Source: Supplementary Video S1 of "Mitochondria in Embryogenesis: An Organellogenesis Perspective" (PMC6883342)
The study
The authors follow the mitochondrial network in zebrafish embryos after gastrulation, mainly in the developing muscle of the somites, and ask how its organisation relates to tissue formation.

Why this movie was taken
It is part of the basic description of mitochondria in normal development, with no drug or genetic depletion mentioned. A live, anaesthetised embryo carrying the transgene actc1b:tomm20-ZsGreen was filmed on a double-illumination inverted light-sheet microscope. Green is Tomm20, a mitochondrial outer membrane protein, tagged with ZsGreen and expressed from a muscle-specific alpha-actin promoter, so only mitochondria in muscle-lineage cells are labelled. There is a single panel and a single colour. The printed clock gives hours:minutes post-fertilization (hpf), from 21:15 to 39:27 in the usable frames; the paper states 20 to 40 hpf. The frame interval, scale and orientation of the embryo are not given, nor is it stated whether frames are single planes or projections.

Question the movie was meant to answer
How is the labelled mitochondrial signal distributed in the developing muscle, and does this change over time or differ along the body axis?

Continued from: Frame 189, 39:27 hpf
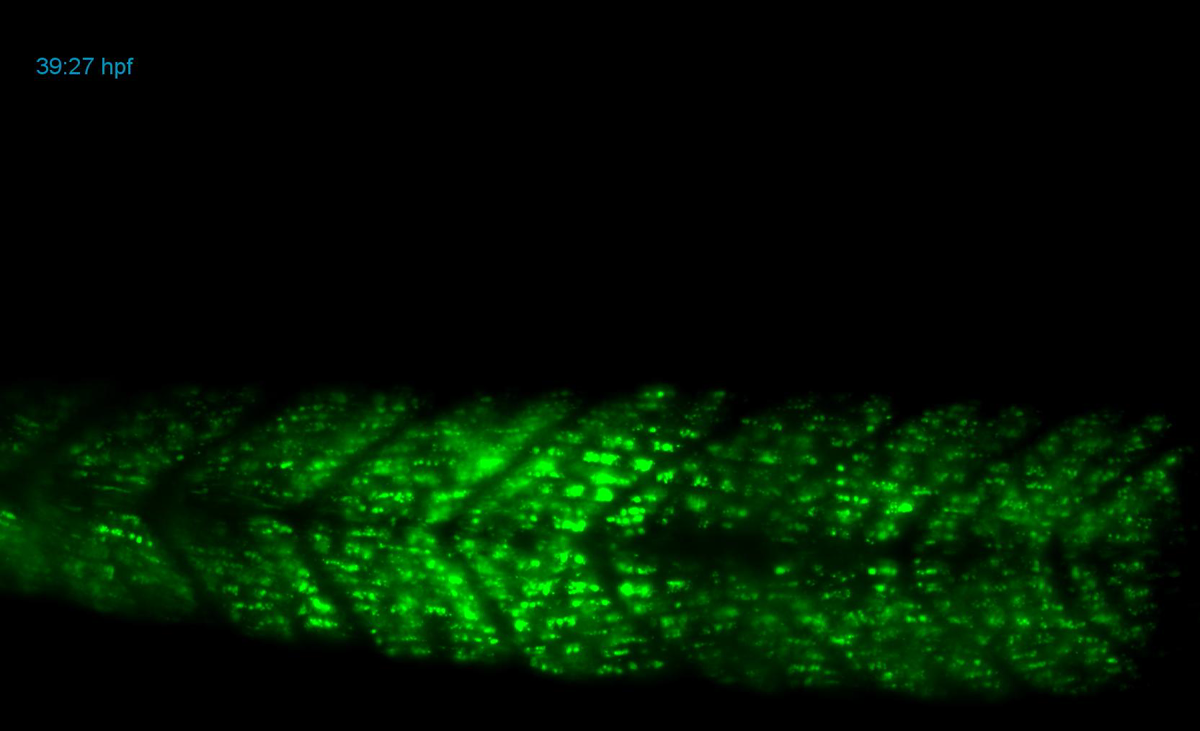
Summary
Zebrafish muscle precursors elongate between somite boundaries and build contractile fibres, whose mitochondria supply ATP and buffer calcium. Tomm20-ZsGreen shows these mitochondria only in cells that have switched on the alpha-actin promoter. At 21:15 hpf, labelled cells are patchy in the trunk and fade to specks toward the tail, consistent with head-to-tail differentiation, although focus exaggerated the gradient. From about 22 to 25 hpf, labelled mitochondria outline successive myotomes, and by 25:06 tail chevrons carry rows of puncta along oblique gaps, probably myosepta. Much of the change between 25 and 31 hpf is muscle moving through the sampled depth, with signal lost and regained too quickly for mitochondrial turnover; 27:12 to 28:42 was not filmed. From 31:27, sharper views show chevrons from trunk to tail and axial streaks at the probable horizontal myoseptum. Between 34:27 and 39:27, short axial rows become widespread, probably along fibres, while most mitochondria still appear beaded. Throughout, tail chevrons draw away from trunk ones: the labelled axis stretches by about 4% per hour near 21–24 hpf, slowing to about 1% per hour by the end. So persistent a stretch points to elongation, with early straightening, more than to tilt. In other zebrafish work, already segmented muscle lengthens by about 13% in five hours after somites form, driven partly by notochord expansion (PMC8327291).

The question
The movie answers this partly. Distribution is clearest: labelled mitochondria are segmental, line probable myosepta (25:06, 31:57) and later form short, often stacked axial rows within myotomes (39:27). Change over time is supported from patchy labelling at 21:15 to filled chevrons, and probably toward fibre-like order: alignment of beads along the axis rises gradually from 31:27 to 39:27 in trunk and tail. However, changing depth may have revealed rows already present, and reporter accumulation cannot be separated from biogenesis. The early head-to-tail gradient (21:15) is plausible but overstated by focus. Later trunk–tail brightness differences are not reliable, because the same muscle dims as it reaches a nearly fixed step and brightens beyond it.

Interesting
Mitochondria line the probable myosepta by 23–25 hpf, before axial rows are clear. They may support developing fibre attachments, or simply occupy fibre ends before spreading inward. I am fairly confident of the rows, which also appear in a counterstained embryo from the same paper, but not of the sequence. Label membranes and myosepta, and image fixed volumes at successive stages.

Axial streaks appear near tail chevron apices by 24:24–25:06 and recur across trunk segments at 31:57–32:12. Muscle pioneers or other slow fibres may align mitochondria early, and the later widespread rows may lie in superficial slow fibres, which run parallel to the axis (PMC10713478). Confidence is moderate for the pattern and low for identity. Co-label Engrailed and slow myosin, and block Hedgehog signalling, which slow fibres require.

Mitochondria still look beaded at 39:27, whereas a matrix-targeted reporter showed reticulate, long-tubular mitochondria in zebrafish muscle at 1–2 days (PMC4506073). They may be discrete organelles between myofibrils, or the beads may reflect limited resolution or clustering caused by ZsGreen. Confidence in biological fragmentation is low. Compare a monomeric matrix reporter and electron microscopy, then use photoactivation to test whether neighbouring beads share matrix.

